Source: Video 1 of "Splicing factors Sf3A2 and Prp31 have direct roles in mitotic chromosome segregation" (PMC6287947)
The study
The authors use RNAi to deplete either of two pre-mRNA splicing factors, Sf3A2 or Prp31, in cultured Drosophila S2 cells, film living cells, and ask whether and how these proteins matter for mitosis. They also study fly embryos, larval brains and human cells.

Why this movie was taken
It is the control for the films of depleted cells. The cells are mock-treated S2 cells, with neither splicing factor depleted. They express histone-GFP (green, marks DNA/chromosomes) and mCherry-tubulin (red, marks tubulin and microtubules). Single panel, with one larger cell near the centre and other cells around it. Spinning-disk confocal; each image is a maximum-intensity projection of eight optical sections 1 µm apart. The clock at bottom right is h:min:s from the start of imaging and runs from 00:00:00 to 01:13:40. The methods state 2 min intervals, but the number of distinct frames suggests shorter ones, so use the printed clock. No scale bar is visible in the two frames checked.

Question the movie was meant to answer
How do the chromosomes and microtubules of a control cell behave over the filmed period, and with what timing?

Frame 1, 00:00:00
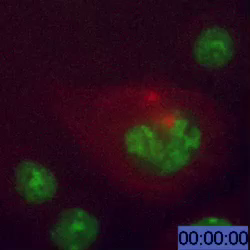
The large central cell is entering mitosis, most likely in prophase. Its histone-GFP chromatin has condensed into thick, lumpy masses with gaps between them, whereas the smaller neighbouring nuclei keep a smooth, round interphase form with one or a few bright spots, probably clustered heterochromatin. Mitotic kinases drive this compaction, which makes the chromosomes movable without tangling.

mCherry-tubulin is concentrated in two foci on the same side of the nucleus, one against the chromatin in a dent and the other farther out in the cytoplasm. These are probably the two centrosomes, already apart but not yet on opposite sides. The rest of the tubulin is spread through the cytoplasm but is kept out of the nucleus, including its chromatin-free gaps. The envelope is unlabelled, but this exclusion shows that it still works as a barrier, so microtubules cannot yet reach the chromosomes and no spindle is visible.

In fly cells generally, microtubules grow from centrosomes and also from around chromosomes; motors and crosslinkers shape them into a bipolar spindle. Kinetochores attach the chromosomes, and the checkpoint holds back anaphase until attachment is complete. Sf3A2 and Prp31 are both present here, so this cell supplies the normal course and timing of those steps, against which the depleted cells can be judged for defects in spindle assembly, chromosome alignment or mitotic progression.

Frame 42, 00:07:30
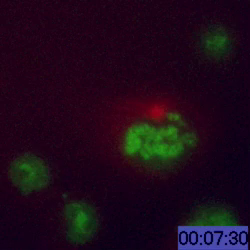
The cell is moving through late prophase, with its nuclear barrier apparently still in place. mCherry-tubulin remained excluded from the nucleus at 05:30, and at 07:30 the nuclear region is still no brighter than the cytoplasm around it. Its chromosomes have condensed further: the broad lumps have resolved into short, dense blocks. The dent in the chromatin filled in by about 03:30, and the whole mass then drew together, leaving a few chromosomes projecting beside the tubulin focus and at one end. Because little tubulin has entered, this gathering more likely reflects condensation and nuclear shape than microtubule pulling on kinetochores.

The outer tubulin focus has moved up to the chromatin and become larger and brighter, with a faint fan of signal around it. This fits a maturing centrosome that recruits γ-tubulin and nucleates more microtubules. The other focus moved over the nucleus, faded by 03:30 and was lost after that; it may lie behind the chromosomes or out of focus, since the neighbouring nuclei blur too. A bipolar spindle is therefore not yet demonstrated.

Diffuse tubulin has dimmed away from the chromatin. The blurring neighbours make focus drift a likely part of this, though polymerization, cell rounding or bleaching could contribute.

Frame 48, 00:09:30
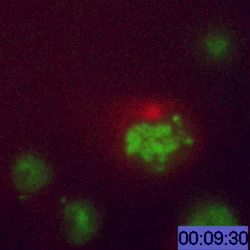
The cell has opened its nuclear barrier and is entering prometaphase. mCherry-tubulin, kept out of the nucleus until about 07:30, now fills the region among the chromosomes at least as strongly as the cytoplasm around it. A general rise in background could not reverse that contrast, so tubulin has entered the former nuclear space. Fly mitosis is semi-closed: prometaphase begins when openings near the poles let microtubules in, while membranes can persist around the chromosomes (PMC6003134). The signal therefore reports permeability, not complete envelope breakdown.

The chromosomes are being rearranged but are not yet aligned. In two minutes the main mass has become more angular, and a chromosome or arm now projects from the side facing away from the tubulin focus. The outlying chromosomes beside the focus and at the far end have become small, bright knobs, one with a faint tail toward the mass. Microtubule pulling or pushing could now produce such shapes, though further condensation or rotation could too.

The visible centrosome remains close to the chromosomes, but no second pole or distinct spindle fibres are resolved, so bipolarity is still undemonstrated.

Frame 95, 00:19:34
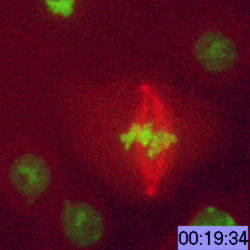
The cell has built a bipolar spindle and is gathering its chromosomes at the equator, probably in late prometaphase. By 11:30 mCherry-tubulin was more concentrated in the former nuclear region than around it, probably helping microtubules assemble among the chromosomes. The chromatin loosened over the same time, and its outlying chromosomes were drawn into a band by 15:34, when a second pole appeared opposite the first. This fits the lost centrosome having lain behind or below the chromosomes. Neighbouring nuclei sharpened then too, so a focus change may have helped reveal it, and its separation cannot be timed.

From 15:34 to 19:34 the pole-to-pole distance grew by about 60%, and mCherry-tubulin resolved into bundles converging on focused poles. Microtubule growth and outward sliding by motors such as kinesin-5 could lengthen the spindle, though tilting into the image plane could contribute. The bundles reaching the chromosomes are probably kinetochore fibres, whose opposing pulls would centre them. The band is still ragged, with arms projecting toward both poles, and no sister separation is visible, so alignment appears incomplete.

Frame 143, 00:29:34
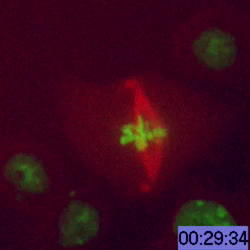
The cell is holding a bipolar spindle at steady state while it finishes aligning its chromosomes, in late prometaphase or early metaphase. Over ten minutes the poles stay almost the same distance apart, so the earlier lengthening has ended. In S2 spindles generally, kinesin-5 sliding and tubulin addition at kinetochores are balanced by minus-end loss at the poles, where KLP10A acts.

The chromosomes keep shifting within the equatorial band. Its two offset halves came into line by about 25:34, and the band then shortened. Opposing kinetochore pulls probably centre it, yet arms still project toward both poles and one cluster lies beside the main microtubule bundles. No sister sets have separated, which fits an unsatisfied checkpoint, though its activity is not shown.

The microtubule bundles have drawn into a narrower body, and the polar foci now sit slightly beyond or beside its tips. The centrosomes may be only loosely tethered to the focused fibres, as is common in S2 cells. Overall dimming of tubulin probably includes bleaching.

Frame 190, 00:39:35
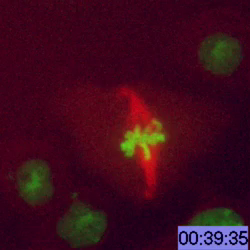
The cell is still in late prometaphase or metaphase, with a stable bipolar spindle and no anaphase. The poles stay about as far apart as at 29:34, which supports the earlier idea of balanced microtubule sliding and turnover.

The chromosomes remain mobile within that stable framework. The arm pointing toward one pole receded, while two long arms came to lie side by side toward the other pole from about 33:34 to 37:35. By 39:35 one of these is still extended, and a looped arm bulges from the opposite face. Because the two parallel arms pointed toward the same pole, they are not separating sister sets. Kinetochore pulls probably hold the centromeres near the equator while the long arms swing freely, although rotation around the spindle axis could also change these profiles.

About 30 minutes after probable prometaphase onset, sister cohesion apparently persists. The checkpoint may still be restraining APC/C, but neither is labelled.

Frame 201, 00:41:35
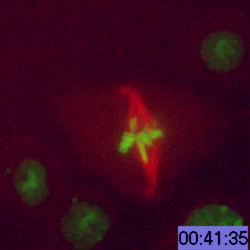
The cell is still holding its chromosomes at the equator of a stable spindle, in late prometaphase or metaphase, and anaphase has not visibly begun. In two minutes the poles have kept their spacing, while the chromosome arms rearranged. The arm directed toward one pole has become longer and straighter, lying along the microtubules. Another now points toward the opposite pole, and the looped arm on that face is no longer distinct. These two arms extend from different parts of a band that remains at the equator, so they are not evidence of sister separation.

Chromokinesins such as NOD generally push arms away from poles in fly cells, so poleward-pointing arms suggest that this push is weak locally, or that microtubule flux carries the arms poleward; both are guesses. The band also shows clearer gaps between chromosomes, but the neighbouring nuclei changed in appearance too, so a focus shift or spindle rotation may explain part of this. The dimmer mCherry-tubulin need not mean microtubule loss.

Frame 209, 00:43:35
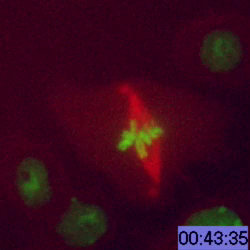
The cell is still in late prometaphase or metaphase: its poles keep their spacing and the chromosomes stay at the equator, with no sister sets moving apart. The arms keep changing within this stable spindle. The long arm that lay along the microtubules has drawn back toward the band, becoming shorter and broader with a hint of two parallel strands, and the opposite arm has shortened slightly. This fits the view that such arms swing freely while centromeres are held at the equator. Chromokinesin pushing may have moved them back, though tilting or spindle rotation could also foreshorten them. The strands could be paired sister chromatids seen face-on or two neighbouring arms; they do not show loss of cohesion.

Both polar tubulin foci now stand out more clearly from the tapered fibre bundles, and one is nearly detached from its bundle tip. This supports the earlier idea that the centrosomes are loosely tethered to fibres focused independently, probably by motors such as Ncd and dynein.

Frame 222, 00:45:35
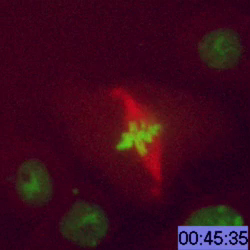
The cell is still holding its chromosomes at the equator without visible anaphase, so it remains in late prometaphase or metaphase. The poles keep their spacing, but one has swung sideways by a few degrees, and the half-spindle leading to it now curves toward the polar tubulin focus. Astral microtubules pulled by cortical dynein could move a centrosome this way and bend the fibres tethered to it. That focus now runs into the fibre tip rather than standing apart, so its tether, though loose, probably still transmits force. Rotation of the spindle could also alter this profile.

The chromosome band changed modestly. A second short arm now shows beside the one pointing to the displaced pole, while the broad arm on the opposite face keeps its two parallel strands. The strands' persistence slightly favours paired sister chromatids over a chance overlap, but does not prove it. They remain side by side, giving no sign that separase has released cohesion.

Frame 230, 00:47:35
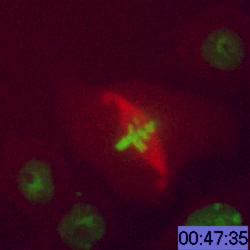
The cell is turning its whole spindle while its chromosomes stay near the equator, still in late prometaphase or metaphase. The two poles have swung in opposite directions, rotating the axis by roughly 10 degrees in two minutes while their spacing hardly changed. This extends the single-pole swing seen at 45:35 and fits cortical dynein pulling on astral microtubules from both centrosomes, though neither the motor nor the asters are resolved. The centrosomes probably lead or lag the stiffer fibre bundles: one polar focus now ends in a sharper hook, and the other sits to the side of its bundle tip, still joined to it.

The chromosome band has turned with the spindle, though apparently less, and has become slimmer. One end has tightened into a smooth rod, and the arms are thinner or shorter. Centring forces could compact it so, but rotation and a focus change, suggested by the altered neighbouring nuclei, could too. A small, faint piece now lies apart from the band toward one pole, probably an arm tip whose link is out of focus. No sister sets have separated.

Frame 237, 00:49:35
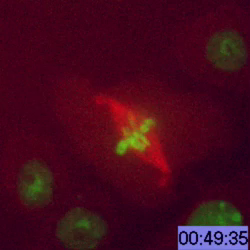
The cell is still turning its spindle as a unit and holding its chromosomes at the equator, without visible anaphase. The axis rotates by roughly another 6 degrees with little change in pole spacing, and one pole moves further than the other. The chromosome band turns in the same direction and stays nearly perpendicular to the axis, so kinetochore fibres probably transmit the rotation to it. Uneven cortical pulling on astral microtubules could drive this, but neither is resolved.

The faint piece that lay apart toward one pole now reads as a longer arm running back toward the band, supporting the earlier guess that it was an arm tip. On the opposite face, the broad arm's two strands are separated by a clear gap. They may be sister arms loosened by cohesin removal, in which case centromeric cohesion could still hold them; two neighbouring arms, or a tilt, could look the same. Both strands point toward the same pole, so they do not show sister segregation.

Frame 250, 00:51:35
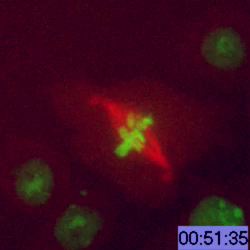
The cell is still holding its chromosomes at the equator of a stable bipolar spindle, without visible anaphase. The line between the polar foci turns by only about 5 degrees and pole spacing barely changes. The fibre bundles turn less than the foci, which again suggests that loosely tethered centrosomes swing at the spindle ends, perhaps pulled by cortical dynein.

The chromosome arms changed more. The two arms facing one pole now look like thick, blunt blocks, and the longer one seems almost separate from the band. On the opposite face, the broad arm is more compact and the gap between its strands has narrowed. That weakens my suggestion of progressive arm-cohesion loss and favours flexible arms shifting or tilting, although the neighbouring nuclei also changed, so refocusing may contribute. Unequal clusters still project from a persistent band, rather than two matching sets moving apart. The checkpoint may still be restraining separase, or the cell may be close to release; these markers cannot tell.

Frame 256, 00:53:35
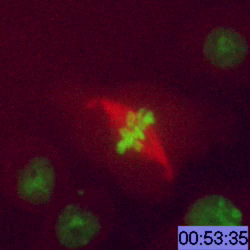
The cell still keeps its chromosomes at the equator of a stable spindle, with no visible anaphase. The line between the polar foci turns by only about 4 degrees and their spacing barely changes. One focus has come away from its fibre-bundle tip, leaving a narrow dim gap, while the other now runs smoothly into its bundle. The two centrosomes are therefore probably tethered unequally, and the intact bipolar shape fits fibres focused by motors such as Ncd independently of the centrosomes. The half-spindles look broader, perhaps because fibres have splayed or the spindle has rolled.

One of the shorter arms facing the detached focus has drawn back toward the band, and one end of the band now shows two parallel lobes, offset roughly along the spindle axis. These could be sister chromatids facing opposite poles, or two neighbouring arms that have turned. The rest of the band shows no matching split, so the lobes are not evidence of cohesion loss, and the checkpoint may still be active.

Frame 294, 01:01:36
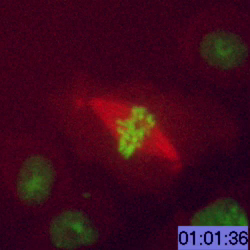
The cell is probably entering anaphase, its sister chromatids coming apart almost synchronously. Until 59:35 it still held thick, paired-looking chromosomes at the equator, with a long arm extended toward one pole from 57:35. By 01:01:36 that arrangement has given way to a broader mass of many strands, thinner than the earlier arms, with gaps opening through its middle. This whole-band change within two minutes differs from the local lobes and gaps I described before, which came and went, and fits single chromatids released along their length. Rolling or refocusing could contribute, and two clean sets have not yet formed.

The likely trigger is checkpoint satisfaction: APC/C destroys securin and cyclin B, and separase cleaves cohesin, though none of these is labelled. Kinetochore fibres would then start drawing sisters poleward. The spindle has also begun to lengthen: the polar foci moved about 8% farther apart between 59:35 and 01:01:36, after holding nearly the same spacing for 40 minutes. Anaphase B may therefore be starting together with sister separation, as it does in most S2 cells (PMC3080273), although the loosely tethered foci make this provisional. The axis has turned about 10 degrees since 53:35. Onset comes roughly 52 minutes after probable prometaphase entry.

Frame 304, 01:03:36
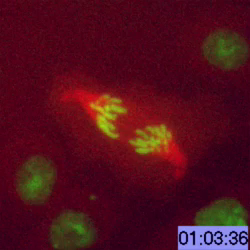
The cell is in mid-anaphase, carrying two sister sets apart along its spindle, which confirms that 01:01:36 caught anaphase onset. In two minutes the tangle of strands has resolved into two groups of similar bulk with a chromosome-free gap. Most arms trail toward the equator, as expected if kinetochores are being pulled from in front and separase has cut cohesin along the arms. No laggard or bridge is visible, so the long alignment period ended in an apparently clean, near-synchronous separation.

Anaphase A contributes most: the distance from leading chromosomes to their poles is less than half what it was from the equator. In fly cells generally, kinesin-13s depolymerize kinetochore fibres at both ends, KLP59C at kinetochores and KLP10A at poles. Anaphase B is running at the same time, with the polar foci about 15% farther apart than two minutes ago and about a quarter farther apart than before anaphase. In S2 cells poleward flux is only partly suppressed at this stage, and the more it drops the faster the spindle elongates (PMC3080273), so microtubule sliding is probably now less offset by minus-end loss. The midzone tubulin is still diffuse, without a resolved central spindle, and no furrow is evident.

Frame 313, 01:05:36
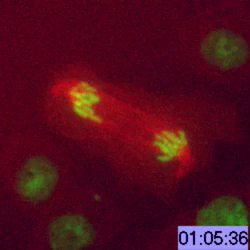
The cell is in late anaphase, clearing its sister chromosome sets from the equator and filling the gap between them with microtubules. The sets are nearly twice as far apart as two minutes ago, while the polar foci are only about 8% farther apart, so anaphase A still contributes most. The tubulin wedges between chromosomes and poles have shrunk as the sets closed in, which fits shortening kinetochore fibres. The bent, hooked poles make the contribution from spindle elongation only approximate.

Each set has become more compact, probably as kinetochores converge on the poles. One arm trails from one set, but it ends well short of the other and no bridge connects them.

mCherry-tubulin between the sets is now stronger, with faint streaks along the spindle axis. This is probably an early central spindle, which in fly cells generally is bundled by Feo (the PRC1 homologue) and centralspindlin and helps position the furrow. No narrow midzone band or clear furrow is visible yet.

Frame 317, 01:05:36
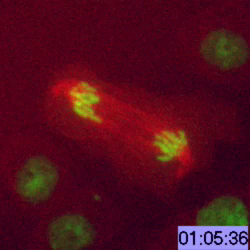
The cell is at the same instant of late anaphase as in the last note: the clock still reads 01:05:36, and the chromosome sets, poles and midzone microtubules are unchanged. This is the same time point shown again, so it is not evidence that chromosome movement or spindle elongation has paused, and no rate can be taken from it.

The earlier reading therefore stands. Both sister sets lie close to their poles with most arms trailing toward the equator, one longer than the rest, and no chromatin bridges the gap. mCherry-tubulin between the sets probably marks an early central spindle, but neither a compact midzone band nor a furrow is yet visible.

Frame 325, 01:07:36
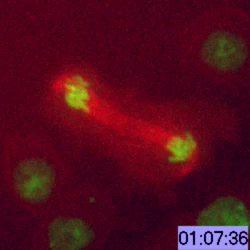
The cell is finishing anaphase and probably starting telophase and cytokinesis, packing its sister chromosomes near the poles while gathering the microtubules between them into one bundle. The sets are about a fifth farther apart, a slower advance than in the previous two minutes, while the polar foci separate by only a few percent. At one end, however, the chromosomes have advanced alongside a sideways-placed focus, so the foci probably understate spindle elongation. The polar tubulin wedges have shrunk further, as kinetochore-fibre disassembly would predict.

Each set is denser and its trailing arms are shorter, probably as the chromosomes are drawn together, and no bridge remains.

The diffuse midzone of 01:05:36 has become a narrower, brighter, slightly bent bundle, strengthening the early central spindle reading. Feo and centralspindlin probably crosslink its antiparallel microtubules. Its tubulin is brighter near the chromosomes than midway, so no compact midbody has formed. The diffuse cytoplasmic tubulin outlines the cell, which is now about a tenth narrower at the equator than on either side, whereas it had no waist at anaphase onset. This is probably the start of furrow ingression, driven by an actomyosin ring that is not labelled.

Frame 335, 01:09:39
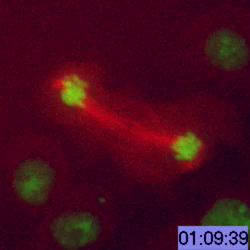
The cell is in telophase and is cleaving, packing each sister set into a compact mass while its waist and central spindle tighten between them. The sets are only about 8% farther apart, after a gain of about a fifth in the previous interval, so segregation is nearly finished. The polar foci have stopped separating, and the small remaining tubulin caps suggest that kinetochore fibres have largely disassembled.

Each set is now rounder and denser, with only short arms and one small tail left. In animal cells generally, BAF and the reforming envelope help gather chromosomes into a single nucleus; neither is labelled here. The chromatin is still knobby, so it has not visibly decondensed.

The cell outline given by cytoplasmic tubulin is now about a fifth narrower at the equator than on either side, so a cleavage furrow is moving inward. The midzone microtubules beneath it have narrowed into a denser, curved bundle, probably through furrow squeezing as well as Feo and centralspindlin crosslinking. A fine oblique dim line partway along may mark two partly offset bundles, or a protein-dense overlap where tubulin signal is low. No compact midbody is resolved.

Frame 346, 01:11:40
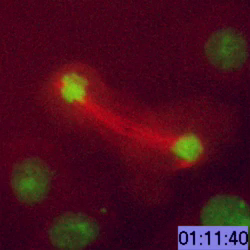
The cell is in telophase, deepening its cleavage furrow while each sister set packs into a future daughter nucleus. The sets are only about 3% farther apart, after 8% in the previous interval. One has become a smooth, rounded mass and the other has lost its tail but stays knobby. Nuclear envelope reassembly could be gathering the chromosomes, though a slight focus change could smooth them too. They remain small and dense beside the interphase nuclei, so decondensation is not evident.

The tubulin at one pole has shrunk back against the chromatin, while a small cap remains at the other, as expected if the last polar microtubules are disassembling or reorganizing.

The cell outline has narrowed further at the equator, to about three quarters of the width on either side, as contractile-ring constriction would produce. The central spindle bows slightly more but has not narrowed further. Continued sliding against a resisting cortex, or uneven furrow pressure, could bend it. Its fine dim line persists near the middle, making an antiparallel overlap somewhat more plausible, although offset bundles remain possible. No compact midbody is visible, so the furrow is still well short of abscission.

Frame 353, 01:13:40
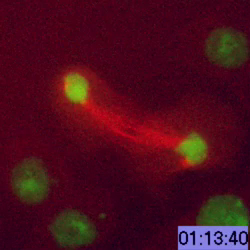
The cell is in telophase and partway through cytokinesis at the end of the film, with segregation almost stopped and its chromosomes merging into daughter nuclei. The sets gain only about 2% in separation. The set that was still knobby is now a smooth oval, as expected if BAF and a reforming envelope are gathering its chromosomes. The other is slightly larger and dimmer, perhaps beginning to decondense, though refocusing could do this too. A compact tubulin focus, probably its centrosome, now sits in a notch on its side, while the tubulin at the other pole is reduced to a small spot.

The furrow has cut deeper: the cytoplasm outlined by tubulin is about 60% as wide at the equator as on either side, and about half its width before anaphase. The central spindle running through this waist has not tightened further. Its fine dim line has opened into a slit running mostly along the bundle, with a distinct strand beside it. This favours separate microtubule bundles, which are also seen in S2 telophases by electron microscopy (PMC6003134), over the antiparallel overlap I leaned toward earlier.

This control cell therefore separated its sisters cleanly about 52 minutes after probable prometaphase onset and reached telophase, with a visible furrow, within roughly 8 more. No midbody has formed, so completion of cytokinesis is not shown.

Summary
This control S2 cell divided its chromosomes into two apparently equal sets using a bipolar spindle with a tubulin focus, probably a centrosome, at each end, and began to cleave. At 00:00:00 its chromatin was already condensing beside two tubulin foci, while tubulin was kept out of the nucleus. Tubulin entered the nuclear space between 07:30 and 09:30, which marks probable prometaphase entry. A second pole became visible opposite the first at 15:34, and by 19:34 microtubule bundles joined two focused poles across the chromosomes.

The spindle then held a nearly constant length for about 40 minutes while chromosomes stayed near the equator and their arms kept moving. This fits opposing kinetochore pulls and balanced microtubule turnover, with anaphase probably restrained by the checkpoint.

Sisters came apart between 59:35 and 01:01:36, probably when separase cut cohesin, and two clear sets followed at 01:03:36. They reached the poles mainly by anaphase A, while the poles themselves moved about 40% farther apart. Midzone microtubules gathered into a central spindle from 01:05:36. The cell outline began to narrow at the equator by about 01:07:36 and had lost about half its width there by 01:13:40, while each set compacted into a smooth daughter mass.

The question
A control cell assembles a bipolar spindle, keeps its chromosomes at the equator, then separates them almost synchronously without laggards or visible bridges. The movie answers this clearly for tubulin entry into the nucleus (07:30 to 09:30), spindle formation (15:34 to 19:34), anaphase (01:01:36 to 01:05:36), and telophase with furrowing (01:07:36 to 01:13:40). Anaphase began about 52 minutes after probable prometaphase onset, and telophase followed within roughly 8 to 12 minutes.

The answer is partial for other timings: the envelope and kinetochores are unlabelled, the second pole's separation may have been hidden by focus, and filming ends before cytokinesis is complete. One cell gives no range, and the effects of Sf3A2 or Prp31 loss cannot be judged without the depleted cells.

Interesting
1. The spindle axis turned by about 40 degrees between 39:35 and 01:05:36, almost all before anaphase. The cell may orient its spindle by cortical dynein pulling, perhaps along its long axis. I am confident of the turning but not the cause. Depleting dynein or Mud, with a membrane marker, would test this.

2. The centrosomes hooked beside the fibre tips, and one stood apart across a dim gap from 53:35 until anaphase onset. Fibre focusing may be partly independent of centrosomes; in S2 cells Asp depletion detaches centrosomes and unfocuses poles (PMC10047693). I am moderately sure of loose tethering. Labelled γ-tubulin or Cnn, with Ncd, Asp or dynein depletion or centrosome ablation, would test it.

3. Anaphase came about 40 minutes after the spindle reached steady length, while arms stayed ragged and mobile. That is at the upper end of the 30 to 40 minutes reported for S2 cells, and nuclear opening to telophase took about 60 minutes against a reported 40 to 50 (PMC3080273). The cell is therefore slow rather than clearly arrested. A few late attachments may sustain the checkpoint, but light damage could also slow exit, since S2 cells are light-sensitive and that study counted only cells reaching anaphase within 40 minutes. Tagged Mad2 and a kinetochore marker, Mad2 depletion, and lower light doses would separate these explanations.

